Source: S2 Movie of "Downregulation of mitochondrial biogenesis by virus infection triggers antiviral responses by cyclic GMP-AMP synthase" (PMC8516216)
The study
The authors infect cultured cells with measles virus, an RNA virus, and examine mitochondria and the innate antiviral response during infection.

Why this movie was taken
It follows mitochondria in living cells, to complement still images. Vero-hSLAM cells (Vero cells stably expressing the measles receptor SLAM) in a glass-bottom dish were infected with rMV-EGFP, a recombinant measles virus that makes infected cells produce EGFP. Red is MitoTracker, which labels mitochondria. The EGFP channel is not shown here, so this movie alone does not mark which cells are infected. Single panel, laser confocal microscope, 37°C, one image every 6 min. The caption says staining at 10 h post-infection and imaging from 8 h for 13 h; the methods say imaging from 11 h for 20 h, so the exact times are unsure. No clock or scale bar is visible in the two frames checked. Circles drawn by the authors mark places they wanted to point out.

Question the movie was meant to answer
Does the shape or arrangement of mitochondria change over time in infected cultures, and if so how, when and where?

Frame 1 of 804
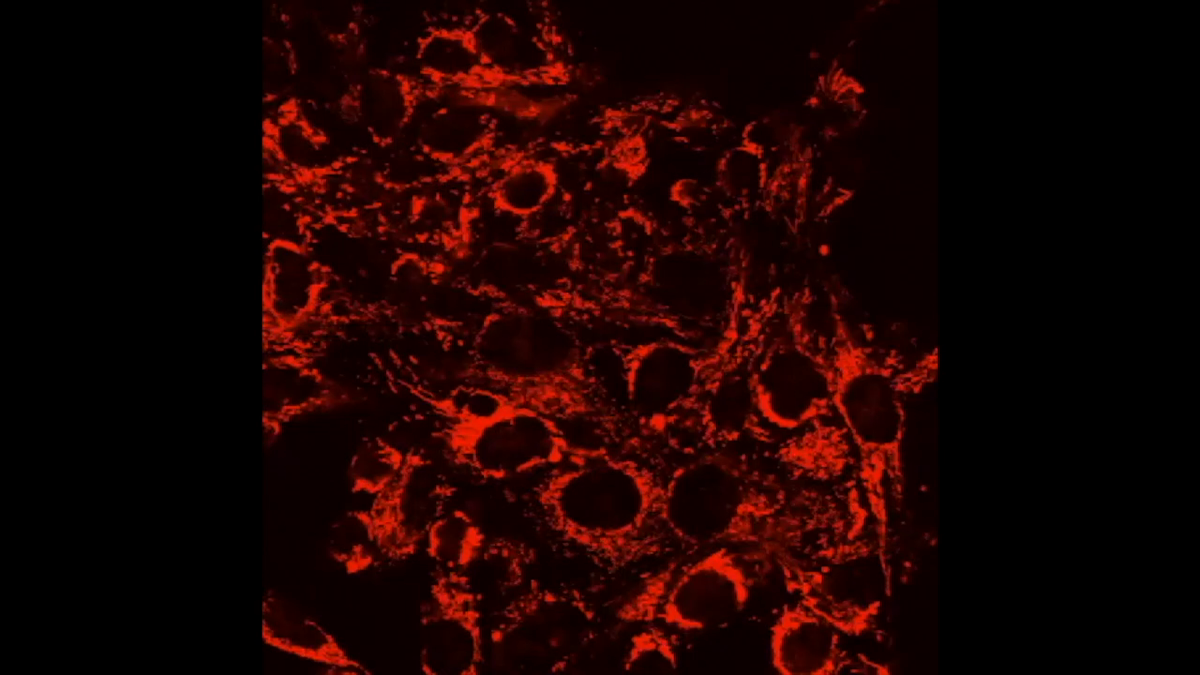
These Vero-hSLAM cells are epithelial cells carrying SLAM, the receptor measles virus uses to enter. The virus replicates in the cytoplasm and, from other work, puts its fusion protein on the cell surface, so infected cells can merge with neighbours into syncytia. Mitochondria supply ATP and constantly divide, fuse and travel along microtubules. They also carry MAVS, the adaptor that relays viral RNA sensing to interferon genes, although Vero cells have lost the type I interferon gene cluster (PMC4263300). The movie asks whether infection reshapes or relocates this network.

At the start, the mitochondria are mostly gathered around the nuclei, which exclude MitoTracker and appear as dark ovals. Many form dense collars, often thicker on one side, probably near the microtubule-organizing centre. Cells at the edge of the island still extend thread-like mitochondria into thin processes, while mid-island cells hold short rods and dots; a single optical section can also cut long tubules into dots, so this is not yet evidence of fission.

Several nuclei lie close together, and MitoTracker alone cannot tell crowding from fusion. A companion EGFP recording of the same field shows infection already under way: a few cells at and near the upper-right edge express EGFP clearly, several others faintly, the rest not detectably. Cells without signal may be uninfected or too early to show. This varied, mainly perinuclear arrangement is the baseline.

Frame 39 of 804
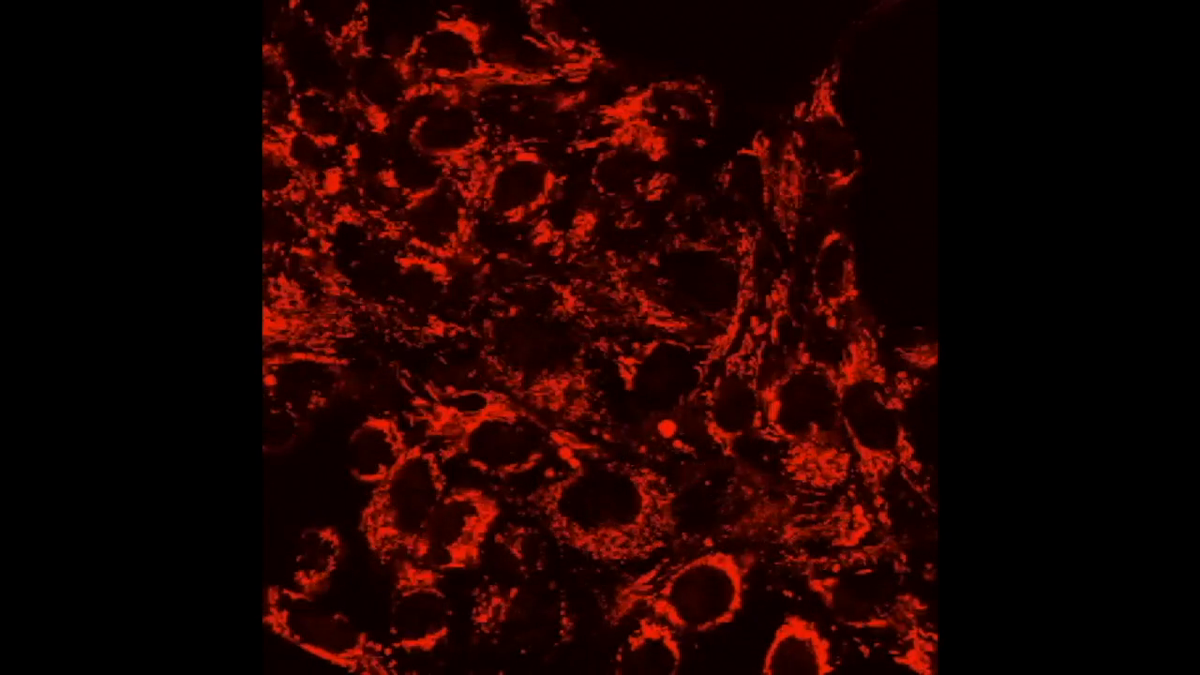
The cells are moving and reshaping, and they carry their mitochondria with them, but the culture as a whole has not switched to a new mitochondrial arrangement. In the cluster by the lower gap, two neighbours draw together until their nuclei lie side by side. Their mitochondria are densest on the outer flanks, with few between the nuclei. Neither cell has detectable EGFP in the companion recording, so crawling or crowding is likelier here than fusion driven by the virus.

At the upper-right edge, fusion does begin. A faint, strip-like cell touching the brightest infected cells roughly triples its EGFP within about 8 min (frames 25 to 33), too fast for new synthesis but expected if cytoplasm mixes through an opened membrane. Mitochondria there still lie in strands along the joined processes, so mixing does not at once rebuild the network.

Just above the lower cluster, the dense mass beside a nucleus opens into looser threads, and a thick crescent in a cell near the right edge thins. Perinuclear gathering is therefore reversible over this interval, although focus drift may contribute. A small round MitoTracker-positive body in mid-island persists and enlarges. Threads survive elsewhere, so there is no general fragmentation yet.

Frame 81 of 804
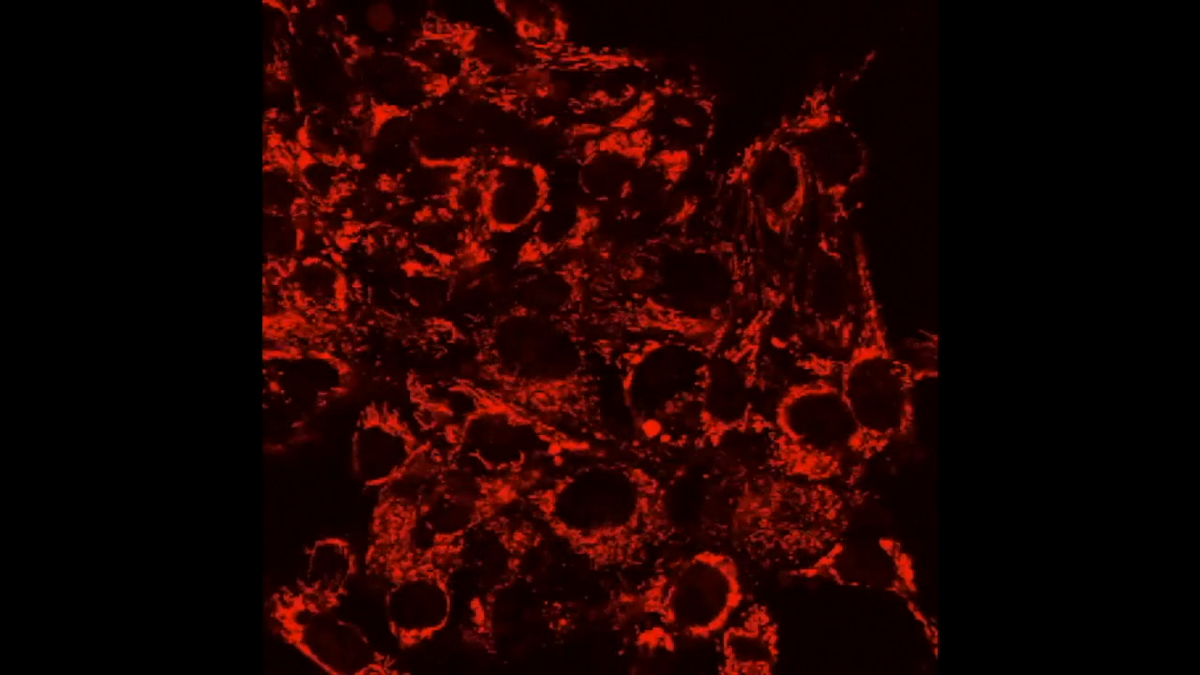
The infected culture keeps rearranging its mitochondria cell by cell, with gathering and spreading happening side by side rather than as one culture-wide change. Near the right edge, a cell first holds mitochondria in a trailing process below its nucleus, then retracts that process. Its nucleus now lies against a neighbour's, and the neighbour's mitochondria have drawn into a smooth crescent around the side facing away from the contact. Motor transport toward the microtubule-organizing centre could do this, as could the cell rounding as its adhesion weakens.

The cell just below does the opposite: its brighter clump disperses into a field of short rods and dots. The paired cells near the lower gap also lose their dense flanks to a granular spread, with blurred nuclear outlines. Both still lack detectable EGFP in the companion recording, so fission, or a different optical section through the cells, explains this more simply than cytoplasm mixing after fusion. Long threads persist in the upper-right cells, including the EGFP-bright ones, so fragmentation is not general. The round mid-island body persists without clear further growth.

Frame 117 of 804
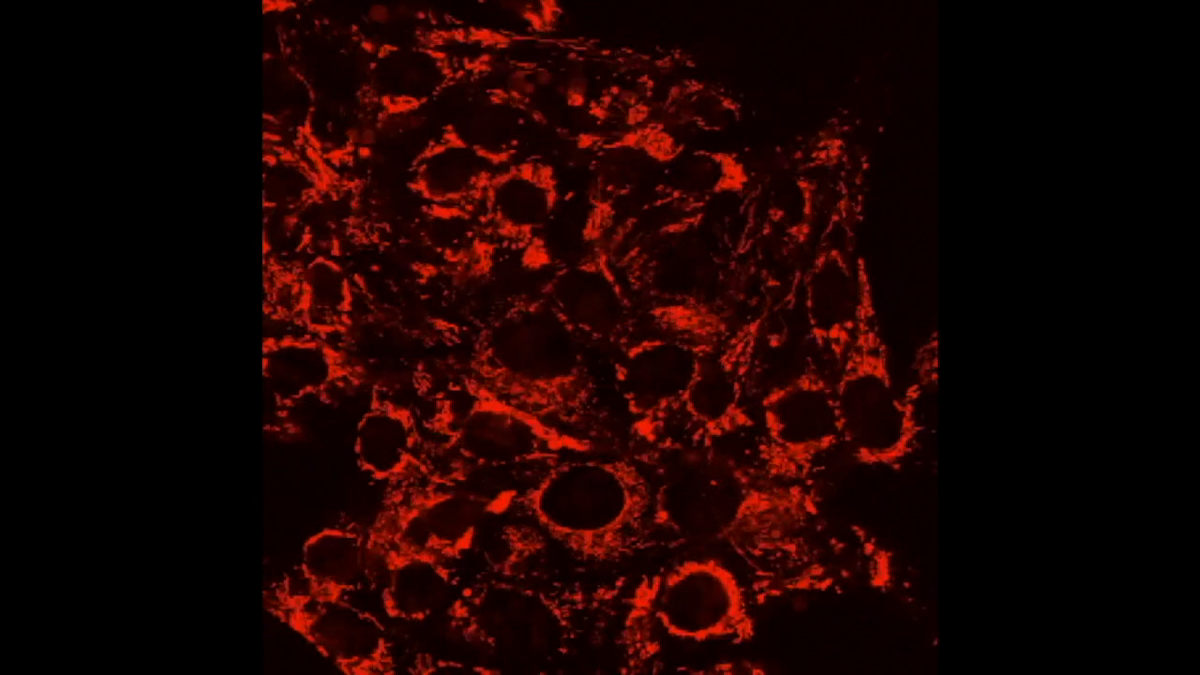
The mitochondria keep gathering and loosening, but more nuclei are now outlined by collars or have dense mitochondria on one side. In the cell above the lower gap, the thick crescent extends into an almost complete collar and stays there, consistent with sustained transport toward the cell centre or with the cell rounding.

In the upper cluster, an infected cell with a compact one-sided mitochondrial cap joins the upper-right syncytium: in the companion EGFP recording the gap between them closes by about frame 99 and their brightness evens out. The cap and its nucleus then move toward the island edge together, so in this cell the mitochondria keep their tie to their own nucleus through fusion. The syncytium's thin tip retracts, and the cell without EGFP enclosed between its limbs loses its mitochondrial ring.

In the right-hand nuclear pair, the left cell's smooth crescent loosens while its neighbour builds one on its outer flank. The left cell has no EGFP and the right one a faint signal, so they are pressed together but not sharing cytoplasm.

Long threads survive nearby, arguing against culture-wide fragmentation. The mid-island body loses its round shape and becomes an irregular clump, making a stable swollen mitochondrion less likely.

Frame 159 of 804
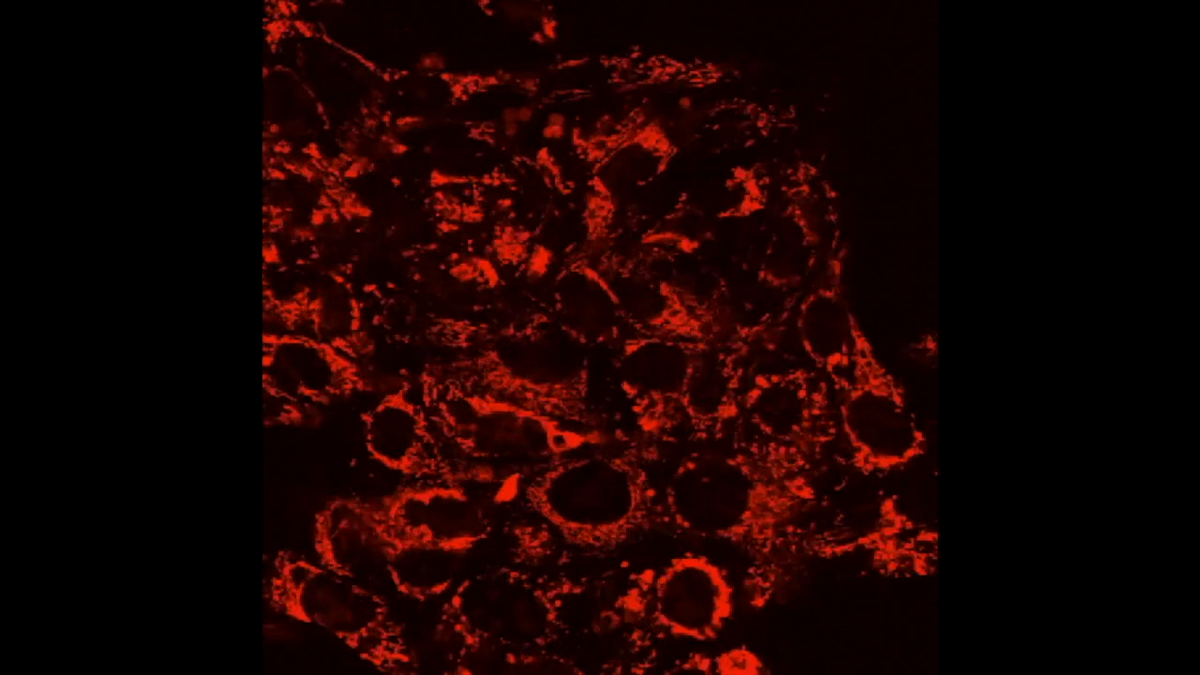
Mitochondrial collars are proving unstable in some cells and durable in others. In the upper-left cluster, two neighbouring cells lose theirs in sequence: the upper collar flattens into bands, then the lower closes inward until a dense granular patch covers the nuclear site. Mitochondria may be packing over the nucleus as these cells round or contract, but either cell moving through the optical section would look similar.

In the right-hand pair, the left cell's collar breaks into scattered, rounded dots, then a beaded outline reappears around its nucleus. The companion recording shows no EGFP in this cell, so this probable local fission is not in a cell visibly making viral-reporter protein. The large central cell and the cell above the lower gap keep their collars throughout.

The central cell's right neighbour goes from no detectable EGFP to strong signal in about 6 min at the end of the interval, so it has probably fused with an infected cell. Its mitochondria stay in a granular patch beside the nucleus, unchanged by the event so far. The upper-right syncytium loses many long threads and shows more dots, consistent with fission, retraction or thickening out of the optical section. A thread-filled process at the upper left argues against culture-wide fragmentation.

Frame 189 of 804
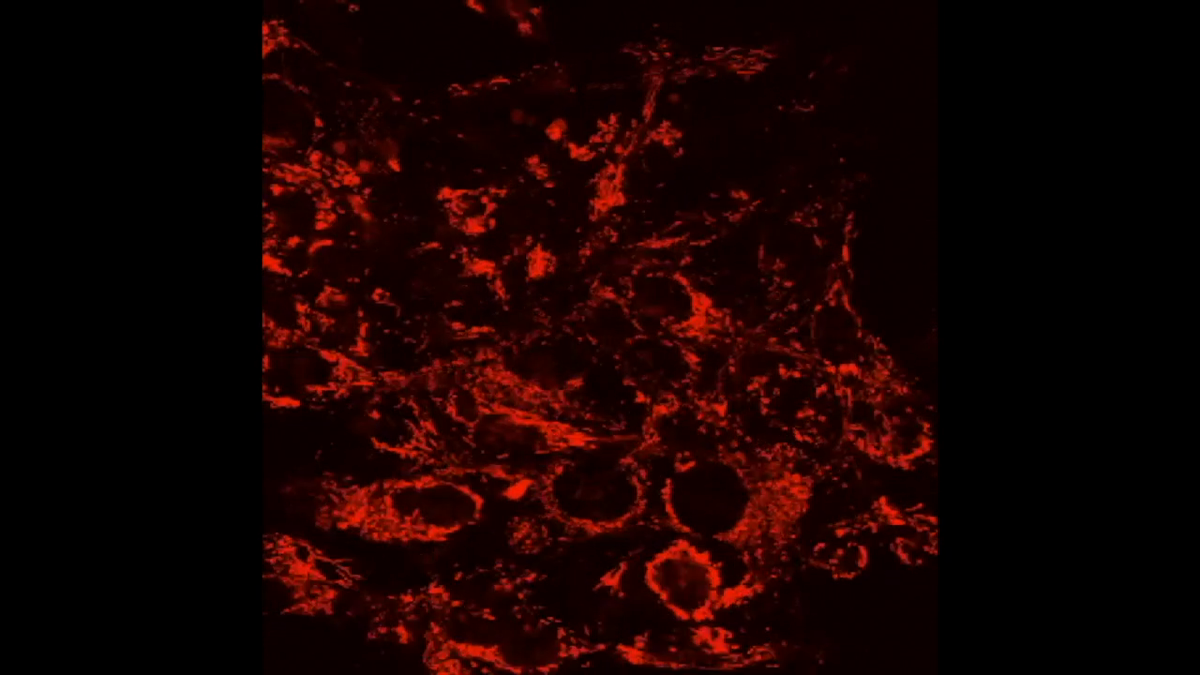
Sustained perinuclear gathering is itself reversible, or at least remodelled. The long-lived collar above the lower gap turns uneven and angular, with haze over its nucleus and mitochondria now leading into a short process on one side. The isolated left-hand cell keeps its ring for most of the interval, then opens it into branching threads. Neither shows more than faint EGFP in the companion recording, so this remodelling does not need advanced infection.

The large central cell's collar thins. Its right neighbour, now EGFP-bright after probable fusion, gains a beaded rim opposite a granular patch; that patch loses its tail and compacts beside the nucleus. Microtubule transport and changing cell shape probably drive both directions, though several nuclei blur together, so focus drift may contribute.

In the upper cluster, another cell with a one-sided cap, also almost without EGFP, loses its clear nuclear outline as its mitochondria align along a straight strand toward the island edge, suggesting elongation. The right-edge collar breaks into shorter pieces, possibly by local fission, but threads elsewhere still argue against general fragmentation.

The mid-island hole vanished early, weakening the vacuole idea. Small rings now appear in right-edge cells, cause unknown.

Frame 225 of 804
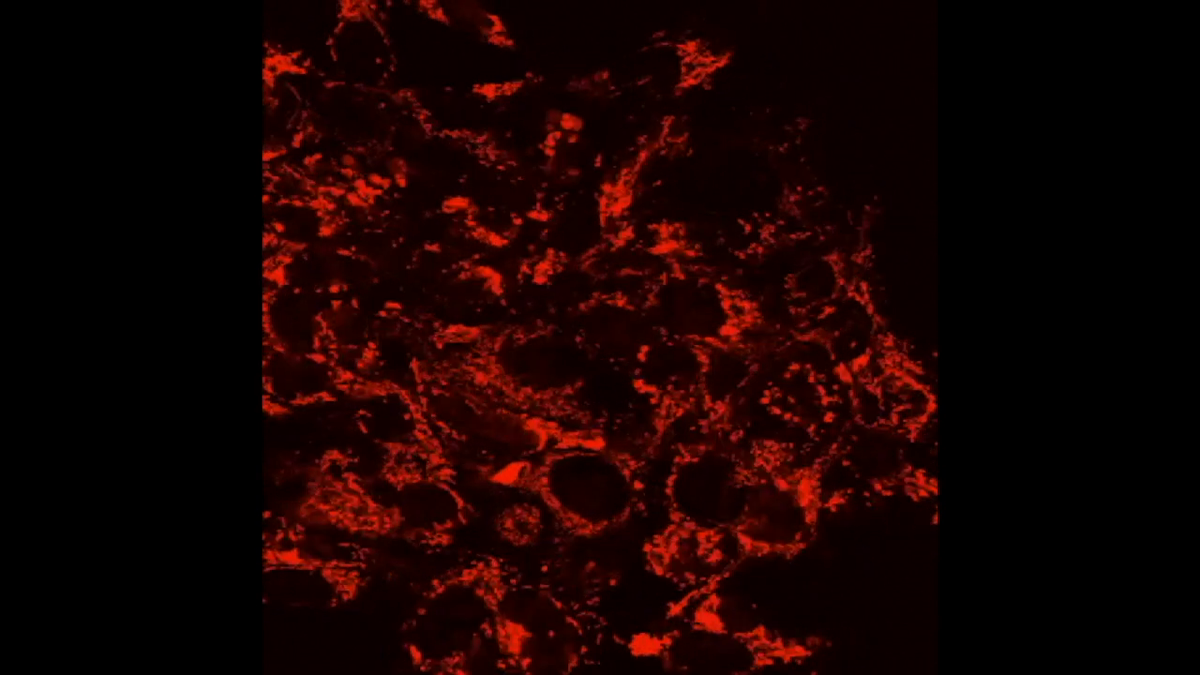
A large syncytium takes shape along the right side of the island, yet its mitochondria stay in local groups around individual nuclei. In the companion EGFP recording, four infected areas there that began at clearly different brightness converge to nearly one level, as expected when fused cells mix their cytoplasm. MitoTracker shows no matching regional change.

Beside the large central cell's right neighbour, a dense mass first concentrates on its outer flank, then clears around a second probable nucleus, which the granular patch had probably covered. A sharp step in EGFP separates this nucleus from the first, so the two belong to adjoining cells rather than one.

The collar in the cell just below, which has only faint EGFP, packs inward and then breaks late into an irregular granular clump, so strong perinuclear gathering is not an end state. The central cell keeps its collar, while the threads above it shorten into a dense bar. In the upper cluster, the strand separates from the band at the island edge, which compacts, suggesting retraction.

Near the right edge, one nucleus stays surrounded by separate, rounded mitochondria. This cell has no EGFP although infected neighbours border it, so the probable fission may reflect stress or crowding. The small rings disperse early.

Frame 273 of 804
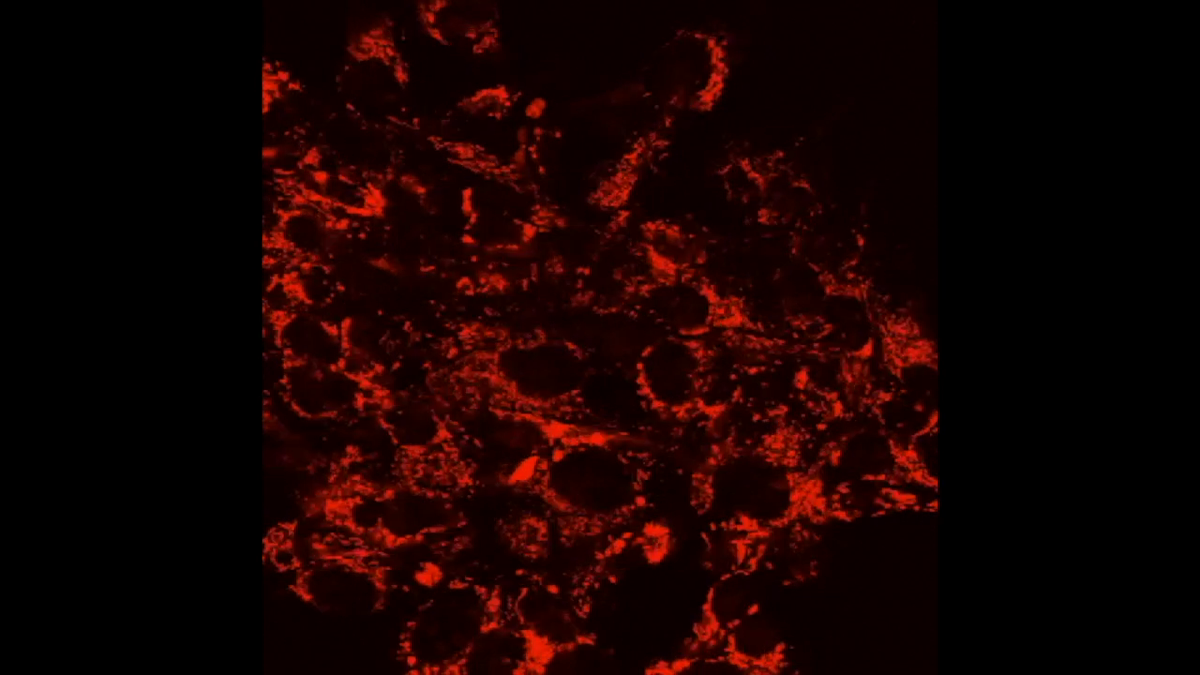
The two nuclei beside the large central cell part company, as expected for separate cells in temporary contact. The outer nucleus shifts toward the lower gap with a mitochondrial rim. That rim thins to an arc, then to scattered dots, while a dense patch stays with the larger nucleus, consistent with mitochondria held near its microtubule-organizing centre.

In the clump below, in cells still almost without EGFP in the companion recording, the mitochondria split into two groups and one compacts into a bright knot. The thick strand beneath opens around a probable small nucleus and then pulls back, as if a cell body were moving through it.

Near the right edge, the rounded mitochondria scatter, re-form a ring and scatter again without visibly rejoining into long tubules. They lie in a cell without EGFP that the syncytium borders on several sides, so this persistent local fission belongs to an unfused cell, while mitochondria in the syncytium around it remain a mix of rods and short threads. At the upper island edge, the compact band becomes a crescent around a nucleus. The central collar holds until late, then thins, while its upper-right neighbour's beaded collar, also in a cell with little EGFP, fills in. Gathering still varies from cell to cell.

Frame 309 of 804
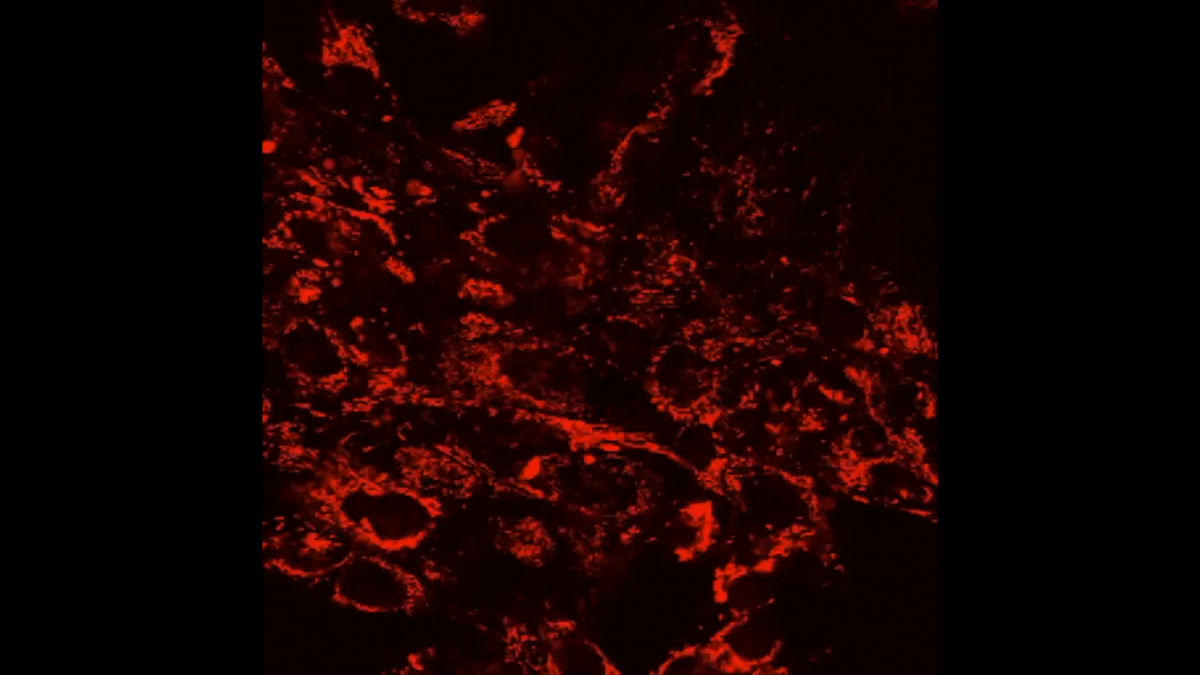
Sustained gathering keeps changing hands between cells. In the lower-left cluster, mitochondria draw in around one nucleus until a loose outline becomes a thick collar that lasts to the end, consistent with sustained inward transport or the cell rounding; this cell shows no EGFP in the companion recording. Meanwhile the large central cell loses its long-lived collar to scattered dots, although its blurred nucleus leaves room for cell movement through the optical section.

Its right neighbour's dense patch thins to a narrow arc while mitochondria gather on the opposite flank. That weakens my earlier reading of a mass held at the microtubule-organizing centre. The nearby bright knot swells, then reshapes into a hooked band, so it was a mobile mitochondrial mass rather than a fixed end state.

At the upper right, the syncytium bulges outward, and inside it MitoTracker shows only a sparse fan of small mitochondria, probably because the same organelles now occupy a much wider cytoplasm; thinner optical sampling of a tall cell would look similar.

The mid-island strand lengthens toward the right neighbour, and the dense bar at the upper island edge draws out into a thin thread. In the enclosed cell without EGFP near the right edge, rounded mitochondria briefly ring a small dark space, then scatter, with elongated pieces among them, so fission is not plainly progressing there.

